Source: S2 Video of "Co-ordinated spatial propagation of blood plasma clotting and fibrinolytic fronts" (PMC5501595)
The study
The authors trigger clotting in a thin layer of human blood plasma with a surface carrying immobilized tissue factor (TF), and follow fibrin by videomicroscopy, with or without plasminogen activators such as TPA, to study how clot formation and fibrinolysis are regulated in space and time.

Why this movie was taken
It is the ex vivo test on plasma from a patient with a catheter-associated vein thrombosis, sampled after thrombolytic therapy started (TPA 0.03 mg/kg/h, with heparin 10 IU/kg/h). No activator was added in vitro. A companion movie shows the assay before therapy. The plasma is platelet-free, recalcified, and contains an inhibitor of contact activation. Single view of the cuvette, without fluorescent markers: the image is light scattered at 625 nm. Fibrin clot appears white, liquid plasma black or dark grey. The grey rectangle at the top is the insert carrying TF. Recorded length 30 min in 121 frames (about 15 s per frame, calculated). Scale not stated for this movie.

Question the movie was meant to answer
Where and when does the fibrin signal change in plasma taken during TPA therapy, relative to the TF-bearing surface?

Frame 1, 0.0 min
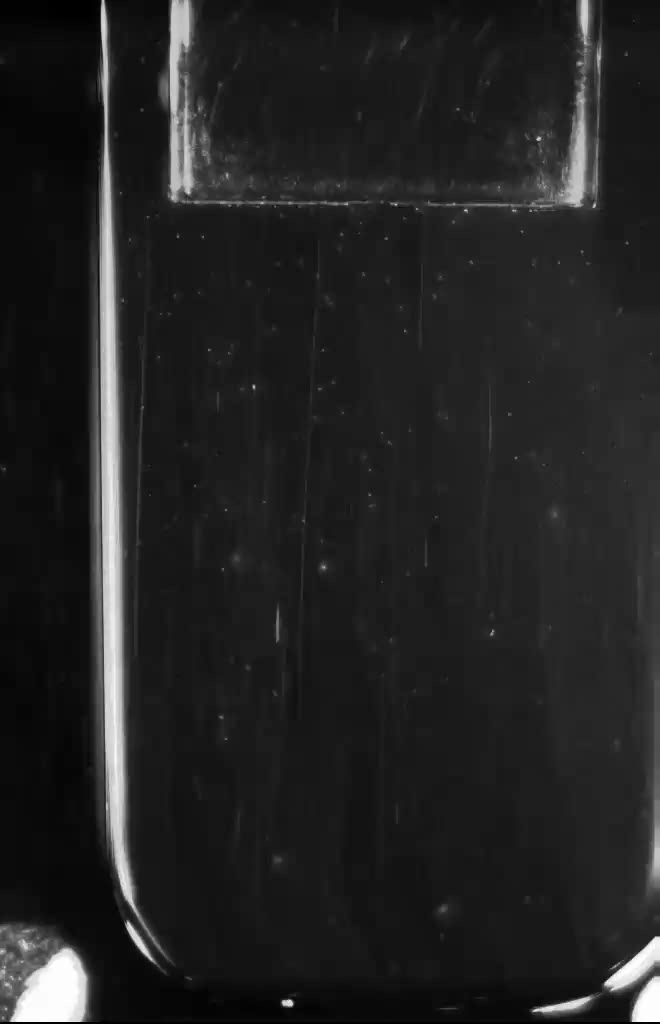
The plasma is still liquid: it is dark throughout the cuvette, with no scattering layer along the TF-bearing edge of the insert, so thrombin has not yet made enough fibrin to see. The sparse bright specks are already present and scattered at random, so they are more likely suspended particles than clot.

Recalcification lets the clotting factors assemble. Immobilized TF binds factor VIIa, which activates factors X and IX at the surface. The resulting thrombin cleaves fibrinogen, and its fibrin monomers polymerize into fibres that scatter light. Thrombin also activates factors V, VIII and XI, and that feedback normally carries clotting away from the surface, while antithrombin restrains it. Because contact activation is inhibited and platelets have been removed, TF should be the main trigger, with propagation left to plasma factors and residual lipid surfaces.

This patient's plasma brings two drugs with it. Heparin speeds antithrombin's inhibition of thrombin and factor Xa, which could delay or shorten clot growth. TPA binds fibrin and converts plasminogen to plasmin there, opposed by PAI-1 and α2-antiplasmin. The assay therefore asks whether fibrin forms at the TF surface, how far it spreads, and whether the TPA still active in the sample can dissolve it.

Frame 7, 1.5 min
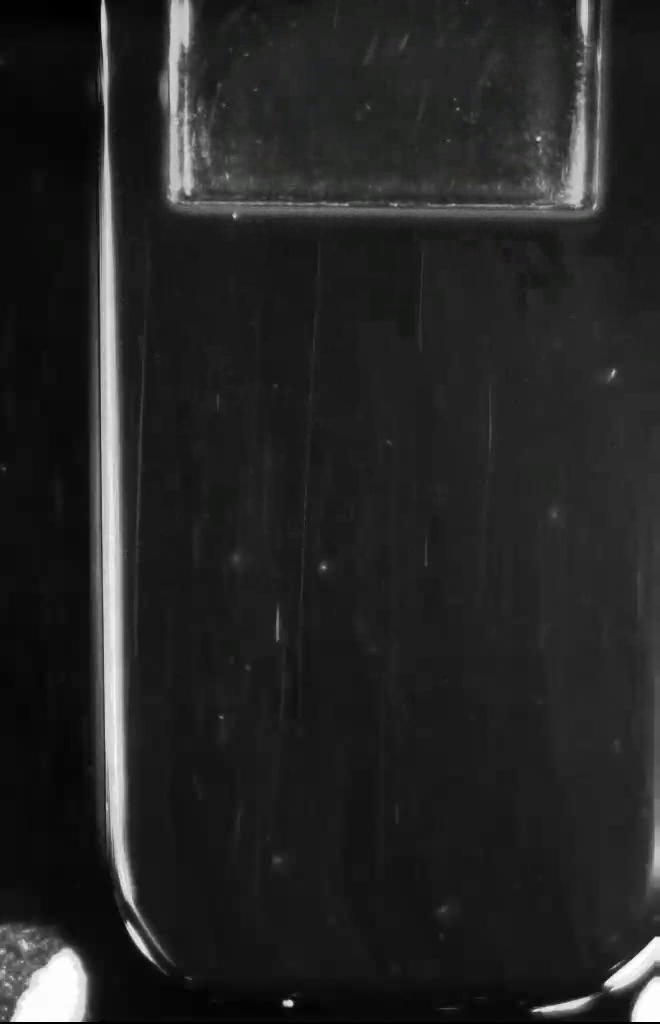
Fibrin has begun to form at the TF surface. A faint layer becomes distinct along the insert's lower edge at about 0.8 min and then brightens and thickens into a continuous narrow band, with a thinner rim along the insert's sides. Its even spread along the edge fits immobilized TF–VIIa making factor Xa and then thrombin right at the surface. The heparin in this sample has therefore not blocked initiation, though the lag is counted from the first frame, not necessarily from first contact with TF.

The bulk plasma is still liquid. Many of the early specks have gone, and a few particles drift freely, some sinking. One rises toward the insert and nearly stops at the band, probably held by the new fibrin mesh. That supports the earlier reading of many specks as suspended particles; the ones that stay put are more likely fixed to the cuvette.

Fibrin is accumulating, with no visible lysis. TPA may already be binding it, but any plasmin made is not yet outpacing polymerization.

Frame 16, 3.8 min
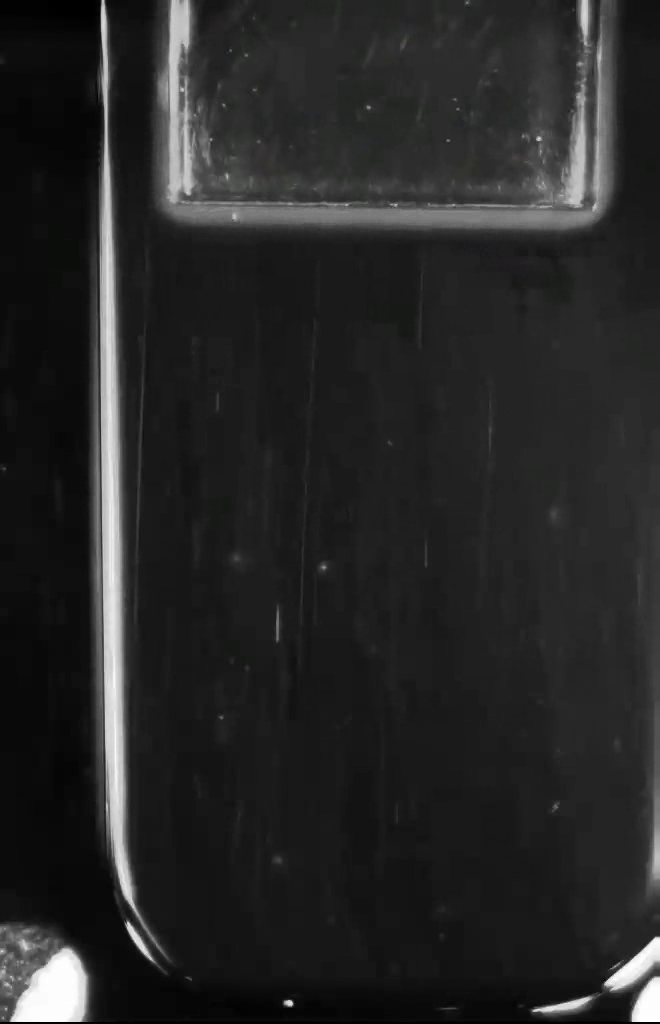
Clotting is moving from initiation into spatial growth: the fibrin layer on the TF-bearing edge roughly doubles in thickness and becomes brighter, advancing steadily into the plasma without a pause. The front stays parallel to the insert and curves smoothly around its corners, while the rim along the sides widens too. That shape fits thrombin being made at and near the TF surface and reaching outward. Diffusing factor IXa probably helps by generating factor Xa beyond the surface, but this early layer could still be largely thrombin and factor Xa made at TF. Heparin-boosted antithrombin may be slowing the front, though this movie alone cannot show by how much.

The particle that stopped at the band has not moved and now lies inside the clot, which strengthens the case for fibrin trapping. Another sinks steadily through the plasma far from the insert, so the bulk there is still liquid. The clot neither thins nor darkens, so lysis is not yet visible.

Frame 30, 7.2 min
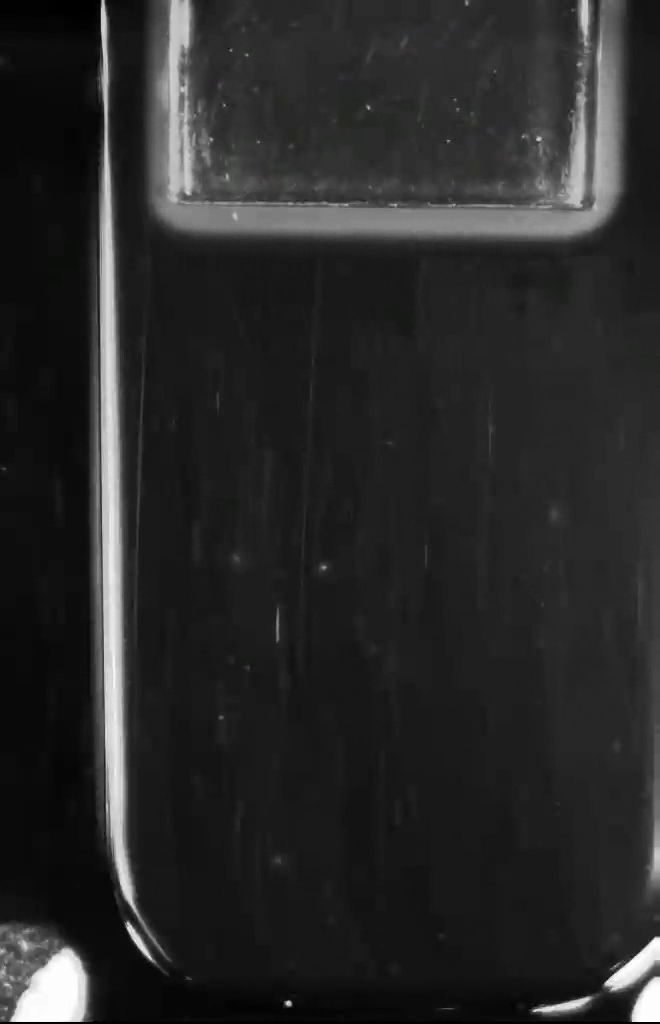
The clot is still growing outward from the TF surface, and thrombin production continues to outrun its inhibition near the front. The fibrin layer thickens by roughly half, widening along the insert's sides and rounding its corners as well. Most of the advance comes before about 5.5 min, so the front may be slowing, though its blurred edge makes a small change in speed uncertain. Slowing would fit thrombin and factor Xa being inhibited by heparin-boosted antithrombin as they diffuse away from TF, with factor IXa and feedback through factor XI only partly replacing them.

The fibrin behind the front also scatters more light and becomes more even, probably because remaining fibrinogen is still being converted and fibres are thickening. The trapped particle keeps its place, so the mesh around it is mechanically intact. The distant plasma stays dark, with no separate clots.

Lysis is still not visible, even in the oldest fibrin beside TF. Plasmin may be building up on the fibres, but it has not yet cut enough of them to lower scattering.

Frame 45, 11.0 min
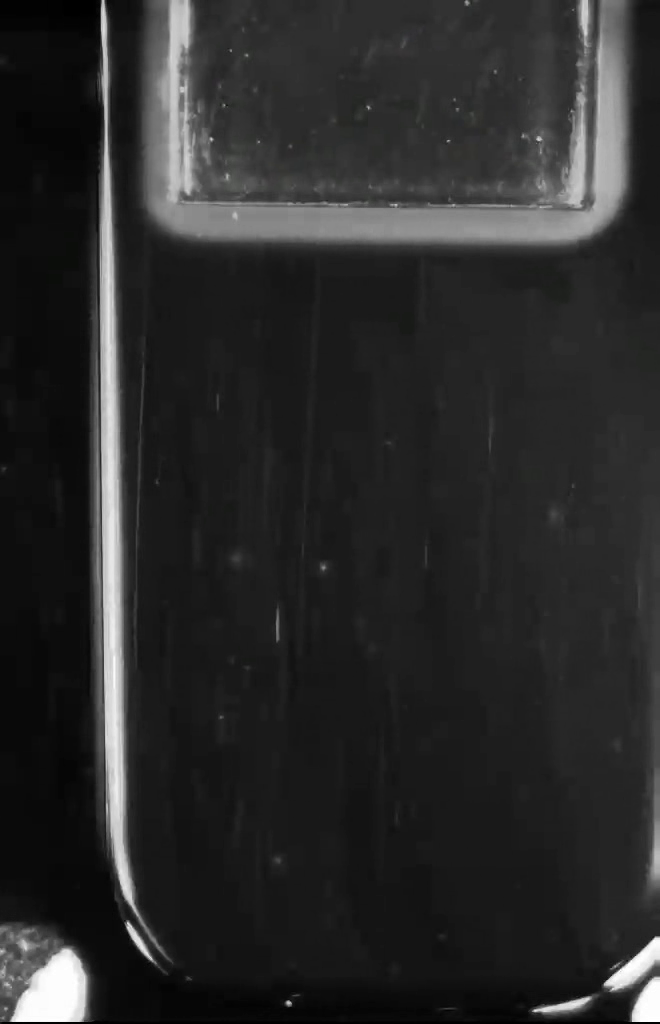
The clot's outward growth is now clearly slowing, so the margin by which thrombin production at the front outruns its inhibition is shrinking. The fibrin layer thickens by only about a fifth to a quarter all around the insert, compared with roughly half over the previous, slightly shorter interval. This strengthens the earlier suspicion of slowing.

Slowing alone does not reveal the drugs, because the companion movie shows that this patient's plasma before therapy slows too as its front leaves TF. That front nevertheless runs about twice as fast, and its clot is already clearly thicker at this age. In other work with this type of assay, heparins leave the lag before fibrin appears almost unchanged but strongly reduce later clot growth (PMC12758956). Heparin-boosted antithrombin is therefore probably weakening the relay through factors IXa and XIa here, although plasmin trimming new fibrin at the front could also contribute and cannot be separated in these frames.

Behind the front, fibrin scatters slightly more light, suggesting that the mesh is still gaining or thickening fibres. The trapped particle has not moved, and the oldest fibrin beside TF has not dimmed, so net lysis is still not visible. The distant plasma remains dark, without separate clots.

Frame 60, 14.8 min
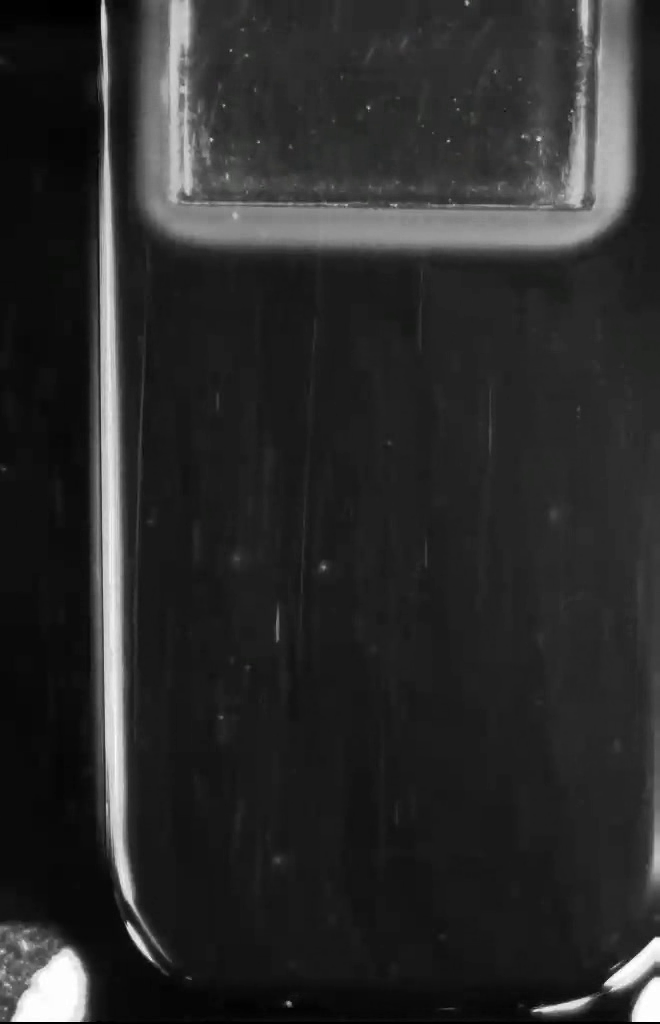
Clot growth continues but keeps losing pace, so thrombin near the front is only just sustaining new fibrin. The fibrin layer thickens by roughly 15% around the insert, in small steps without a burst or retreat. TF now lies behind a thickening layer of clot, so factor Xa and thrombin made there must survive a longer diffusion path, with heparin-boosted antithrombin probably removing much of them on the way.

Inside the clot, a faint layering is emerging: the outer part scatters slightly more than the fibrin nearest TF. This could be denser fibres forming where polymerization is slower, or the first plasmin cutting of the oldest fibrin, but the contrast is too weak to call lysis. The trapped particle holds its position, so the mesh around it still bears load. A small particle drifts slowly upward in the plasma beyond the clot, showing that this region remains liquid, and no separate clots appear.

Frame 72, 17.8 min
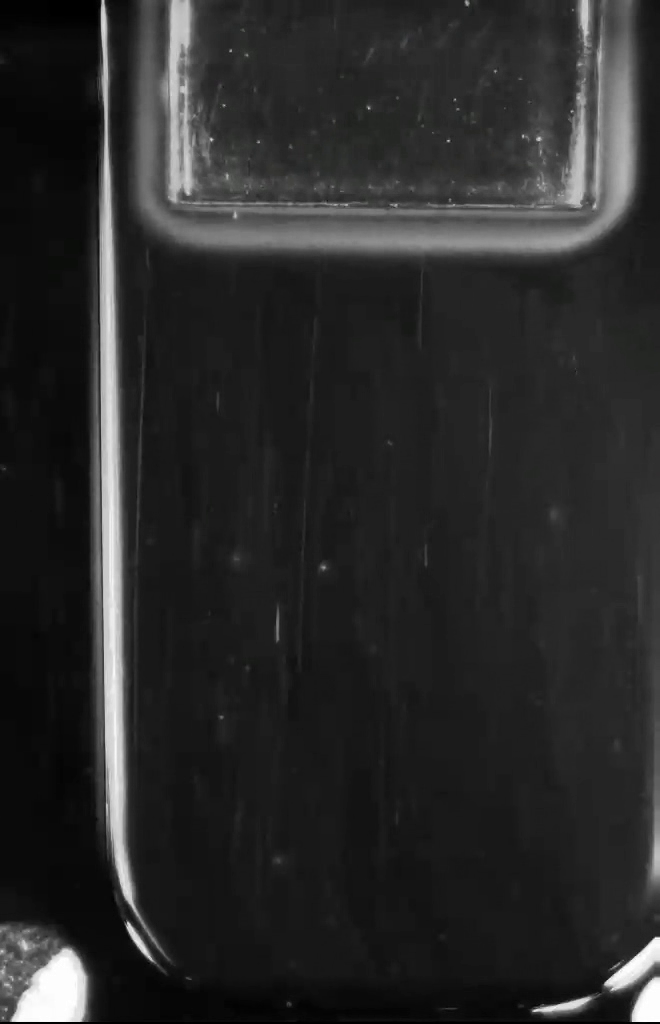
The clot has begun to dissolve from the inside. From about 15.5 min, fibrin just outside the TF-bearing edge progressively loses scattering, and by now a dim zone runs parallel to the insert's lower edge, with a weaker one along its sides, while the outer fibrin remains bright. Because this fibrin had already formed, its fading favours lysis over a difference in fibre density, so the faint layering at 14.8 min was probably lysis starting. A very thin layer directly on the lower edge, although among the first fibrin to form, fades more slowly. It may be better protected, perhaps by TAFI activated where thrombin was highest, but that is a guess.

No activator was added, so the likely driver is therapeutic TPA still active in the sample; the companion movie of pre-therapy plasma shows no such fading. This old fibrin has had a long time to bind TPA and plasminogen. Early plasmin cuts expose C-terminal lysines that bind more plasminogen (PMC3891004), which would explain a long lag followed by quicker loss. Contraction is unlikely without platelets.

Meanwhile the outer front still advances, by roughly a tenth of the clot's thickness, so clotting and lysis coexist in separate zones. The trapped particle stays put within the fading zone, so lysis there is probably still partial.

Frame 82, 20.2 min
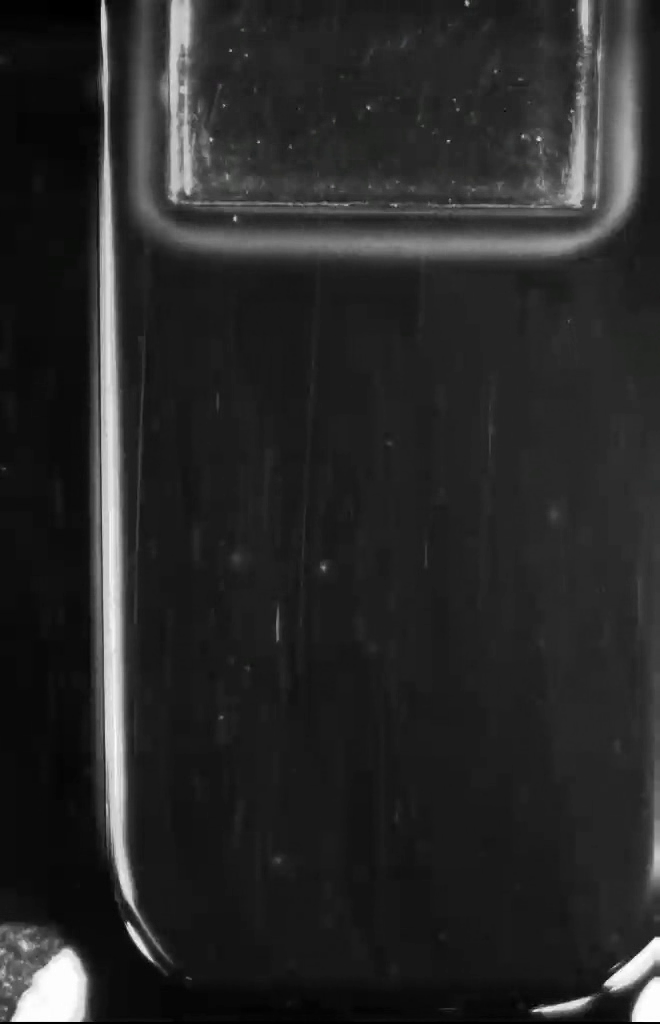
Lysis is now spreading outward as a front, chasing the clotting front. Along the lower edge, fibrin a short distance from TF has darkened almost to the level of liquid plasma, and the boundary of this dark zone moves steadily outward. The sides clear in the same pattern but lag behind. The outer edge creeps forward more slowly, so the remaining bright fibrin narrows into a band that still follows the insert's outline.

Apart from the thin layer lying directly on the lower edge, which is fading late and remains visible, lysis follows the order in which fibrin formed. That favours fibrin age over easier access from the surrounding plasma, where TPA should also be present. Plasmin, TPA and plasminogen released from dissolved fibrin may also attack the next layer; confocal work elsewhere shows TPA leaving digested clot with the fibrin fragments (PMC5547096). Younger fibrin may be partly shielded by thrombin-activated TAFI, which removes plasminogen-binding lysines.

The cleared zone does not brighten again despite lying close to TF, probably because its fibrinogen is used up. The trapped particle shifts outward slightly at most, so some fibrin may still hold it.

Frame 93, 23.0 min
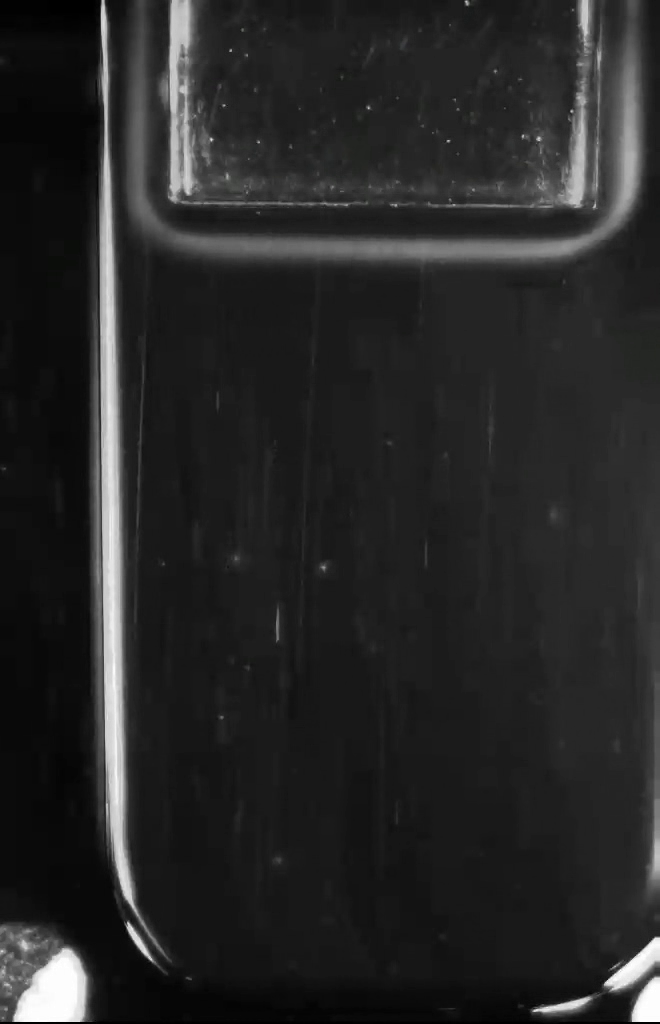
Lysis has now returned most of the region along the lower TF-bearing edge to liquid, and the trapped particle shows it. Held since about 1.5 min, the particle drifts slightly outward from about 20 min, then turns around between 21.2 and 21.5 min and rises to the insert's edge. It then slides along that edge and is still faintly visible there. It was rising when fibrin first caught it, so it has probably resumed that motion now that plasmin has cut the fibres holding it. Loss of scattering and loss of mechanical hold now agree, which makes a mere change in fibre thickness unlikely.

The thin layer that had persisted directly on the lower edge also fades, nearly to plasma level along most of it, so this fibrin was delayed rather than resistant. Along the insert's sides, clearing is still incomplete.

The lysis front keeps moving outward faster than the outer clot edge, so the remaining fibrin narrows into a thinner, slightly dimmer shell. Lysis is therefore outrunning clotting. The cleared plasma still does not re-clot, consistent with fibrinogen depletion, though heparin or loss of TF activity could also contribute.

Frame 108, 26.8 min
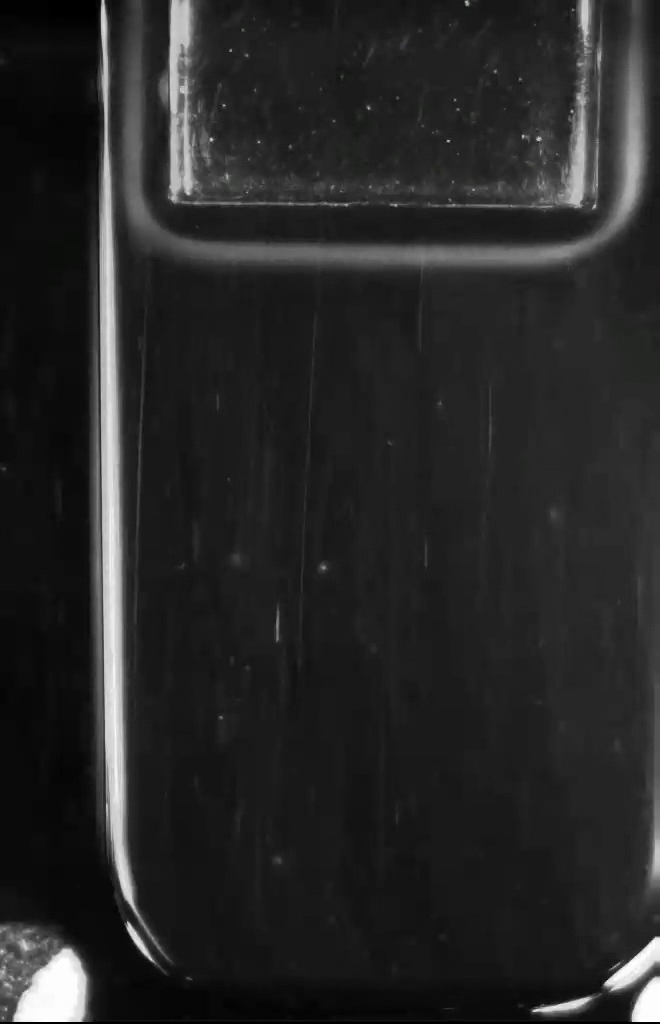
Lysis keeps moving outward and slightly outpaces clotting, so the remaining shell narrows only modestly over this interval. Its inner boundary recedes farther from the insert's lower edge and sides, while its outer edge advances nearly as far. The surviving fibrin is therefore a somewhat thinner, dimmer band lying farther from TF. Some thrombin is probably still converting fibrinogen at the outer edge, perhaps sustained by factors IXa and XIa or by thrombin released from dissolving fibrin, but heparin-boosted antithrombin should be limiting it.

The shell stays continuous and follows the insert's outline, which supports plasmin clearing fibrin in an orderly sequence rather than at random weak spots. The freed particle goes on sliding along the insert's lower edge, brightens at about 23.5 min and is gone by 24.0 min. Its free travel shows that the cleared zone is liquid, and that zone still does not re-clot.

Beyond the shell, the small particle that was drifting upward in the plasma at 14.8 min reaches the shell's faint outer rim at about 24.3 min and cannot be followed further. Stopping there would fit capture by newly formed fibrin, but it may simply be hidden. Another particle rises slowly farther out, so the outer plasma is liquid too.

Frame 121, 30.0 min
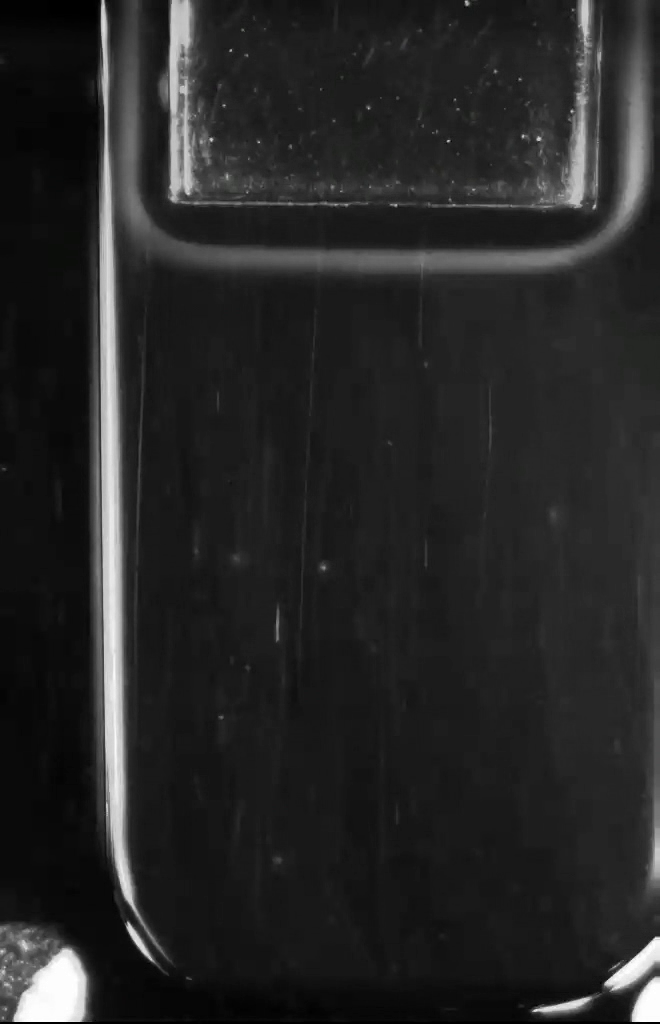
The system ends close to a moving balance, with plasmin dissolving fibrin on the inner side of the shell while thrombin still adds some on the outer side. Both boundaries move away from TF by small, similar amounts, so the shell shifts outward without further narrowing. The two fronts now travel at nearly the same slow, steady rate, because lysis has slowed to the pace of clotting. The balance is in position more than in amount: the shell keeps losing a little scattering, so the fibrin now being laid down may be sparser, or plasmin may already be thinning it. Each new layer probably needs time to gather TPA, plasminogen and plasmin before it gives way, and that delay would keep a band of young fibrin alive. TAFI or local inhibitors could lengthen it.

The shell remains unbroken, and the zone beside TF stays dark without re-clotting. A particle rises steadily toward the shell without reaching it, so the outer plasma is still liquid there. In this plasma, TF could start a clot despite therapy, but lysis later cleared it from the TF side outward, incompletely by 30 min.

